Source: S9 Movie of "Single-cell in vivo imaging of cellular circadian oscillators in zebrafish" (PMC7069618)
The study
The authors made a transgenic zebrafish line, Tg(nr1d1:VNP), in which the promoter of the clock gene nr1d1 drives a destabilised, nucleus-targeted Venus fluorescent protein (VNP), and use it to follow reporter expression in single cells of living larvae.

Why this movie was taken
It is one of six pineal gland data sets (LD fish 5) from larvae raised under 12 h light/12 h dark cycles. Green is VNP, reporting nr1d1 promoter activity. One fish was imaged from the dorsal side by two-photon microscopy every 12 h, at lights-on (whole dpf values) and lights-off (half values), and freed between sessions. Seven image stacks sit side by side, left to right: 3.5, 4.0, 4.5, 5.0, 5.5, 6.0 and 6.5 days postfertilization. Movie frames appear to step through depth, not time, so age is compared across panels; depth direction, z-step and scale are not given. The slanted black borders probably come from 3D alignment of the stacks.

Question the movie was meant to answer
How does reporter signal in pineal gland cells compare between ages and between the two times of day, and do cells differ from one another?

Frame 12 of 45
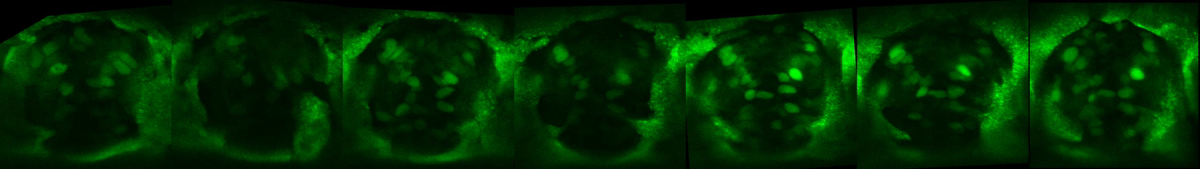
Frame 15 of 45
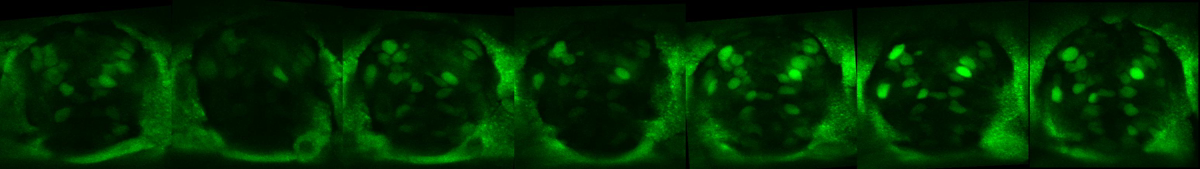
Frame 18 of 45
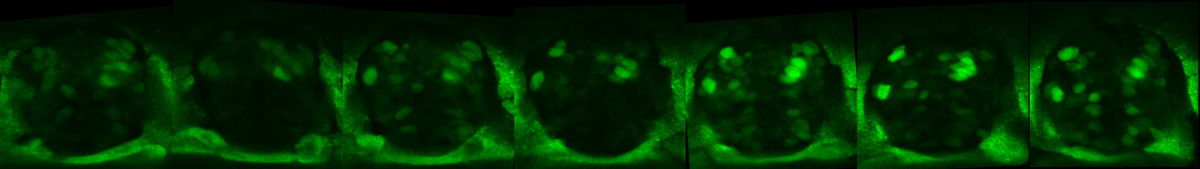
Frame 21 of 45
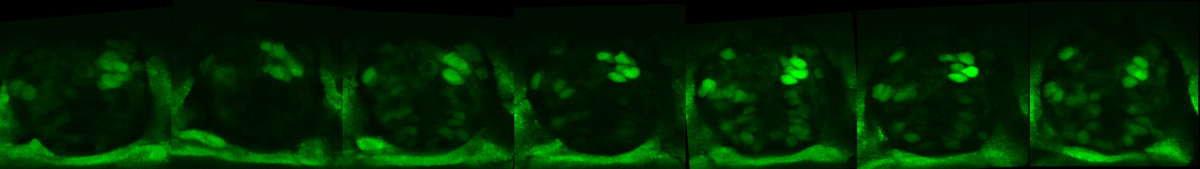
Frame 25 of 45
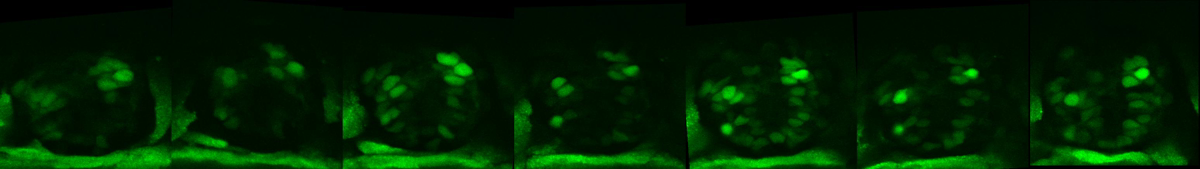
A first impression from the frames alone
A minority of pineal cells carry more nr1d1 reporter at lights-on (6.0 dpf) than at lights-off on either side. Seen: the upper edge nucleus, its lower partner and the round nucleus opposite the cluster are brightest at 6.0 dpf when each is compared at its own best focus, by about 15% over 5.5 dpf in my earlier notes. Most nuclei in the same stacks dim at 6.0 dpf. A change in excitation or collection across the whole session would shift all cells the same way, so the opposite signs within one gland point to cell differences. Inference: these cells could have a later phase, slower VNP loss, a weak rhythm on a rise that levels off, or a promoter driven by another input. If the phase is truly late, the pineal would hold two timing classes under one light cycle.

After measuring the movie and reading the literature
A few bright pineal cells miss one dawn dip
In one zebrafish larva, four bright pineal cells failed to dim at one dawn although all four had fallen below trend at the dawn before, which fits a clock-gene signal that has climbed to a high level better than it fits late-running clocks, although the cause was not tested.

The test that would settle this, frequent sampling with a constant nuclear reference, cannot be run on the movie, and one integration test came out against the observation.

What is seen: at 6.0 dpf (lights-on) the upper and lower edge nuclei, and a left inner nucleus, have peaks 13-15% above 5.5 dpf and also above 6.5 dpf. The round nucleus is clipped in all three panels and cannot be ranked by its peak. Most of the gland does the opposite: 15 of 24 matched nuclei are dimmer at 6.0 than at both dusks, 3 brighter, and only 1 of 21 brighter once clipped nuclei are set aside. An unmasked matching that includes skin gave a larger minority, 13 of 39.

The excess is small and depends on how it is measured. A fixed volume leaves +8-9% over 5.5 dpf in 3 of 3 nuclei; the half-maximum outline leaves none. Two of those three nuclei are clearly smaller in area in the 6.0 dpf stack, as sharper imaging would make them.

A late clock should show at every dawn. All four cells were below their own trend at 5.0 dpf, by peak and by fixed volume, and above it only at 6.0; the upper one's identity at 4.5 dpf is uncertain. They step up sharply between 5.0 and 5.5 dpf, then stay high. In this fish, escaping the dip goes with brightness even without clipped cells (rho 0.49, n=21). Of three other light-dark fish, only fish 6 hints at the same link (5 of 14 bright cells against 1 of 29), and its rank correlation is not significant; fish 1 and 4 do not show it.

My reading, inferred, is a developmental climb that masks one dawn dip, enlarged by clipping and focus. Two results go against it: the lower edge nucleus dipped normally at 5.0 dpf, so a weak rhythm is not shown, and the lightly clipped nuclei fall again at 6.5 dpf. Imaging alone remains a serious rival. Cell type is untested, as this fish has no marker.

The paper already plots the phenomenon for the population: oscillation coefficients below zero, a flat rod-like average, and a count of cells with dusk below dawn (Fig 3; S2 caption; S2 itself not available). In two other fish sampled every two hours, bright and dim cells share a phase near ZT12, although Fig 4d has a small late tail and a few cells in fish 1, 4 and 6 were above trend at both dawns. A late phase arising after 5.5 dpf is not excluded, but nothing here favours it.

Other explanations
Imaging alone (sharpness, local attenuation, remounting, interpolation in registration), about 25%. For: 0 of 3 nuclei keep the excess over 5.5 dpf by half-maximum integration; 2 of 3 are clearly smaller in area at 6.0; it would explain the fall at 6.5. Against: 3 of 3 keep +8-9% in a fixed ellipsoid, and 15 of 24 gland nuclei dim in the same stack. No constant nuclear reference exists to settle it.

Later circadian phase (second timing class), about 6%. For: a local maximum at one dawn; idx at 5.0 and 6.0 correlate across cells in S5, S8, S10 (rho 0.72, 0.77, 0.65), so cell differences are partly stable; Fig 4d has a small tail toward ZT15-20; 1, 1 and 2 cells in S10, S8 and S5 are positive at both dawns. Against: 4 of 4 cells here are negative at 5.0 dpf; the paper reports narrow phases (R=0.86, 117 cells, two fish) with no difference between bright and dim clusters.

Slower VNP loss, about 2%: should blunt the dip at both dawns; the lower edge nucleus dips normally at 5.0.

Separate transient promoter drive, about 2%: untested.

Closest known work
Nearest, opened: PMC7069618, the source. Same fish and data; it already plots cells with dawn above trend or dusk below dawn, and bright cells with low relative amplitude. What is left: only that four identified cells in LD fish 5 change sign between the 5.0 and 6.0 dpf dawns, which is detail rather than a new result.
PMC546037 (passages opened): per3-luc larvae, circadian rhythm on top of a developmental rise and reporter amplitude damped by protein stability; whole animals, no single cells.
PMC3899219 (passages opened): clock rhythms in adult zebrafish brain regions with similar peak phase; no single pineal cells.
PMC6197868 (abstract only): two rat pinealocyte subtypes with cell-type-specific daily expression.
Westermark 2016, cited by the authors for lower relative amplitude at higher mean, was not opened.

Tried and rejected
Global translation matching (correlation 0.54-0.59) left 24 gland triplets and missed the three named cells, so those were seeded by hand. The unmasked rerun added skin nuclei in the main movie; its 13 of 39 is reported but not relied on. S11: red values were 2-5 grey levels and green was saturated, so rod identity could not be scored; its red-index correlations (0.44, 0.65) are not used. Hourly S3: automatic tracking jumped between neighbours and the search box for one rising nucleus sat on its border; both discarded, although the raw tracker output did include late apparent phases, which I cannot interpret. Surrounding tissue was too variable for a session gain reference.

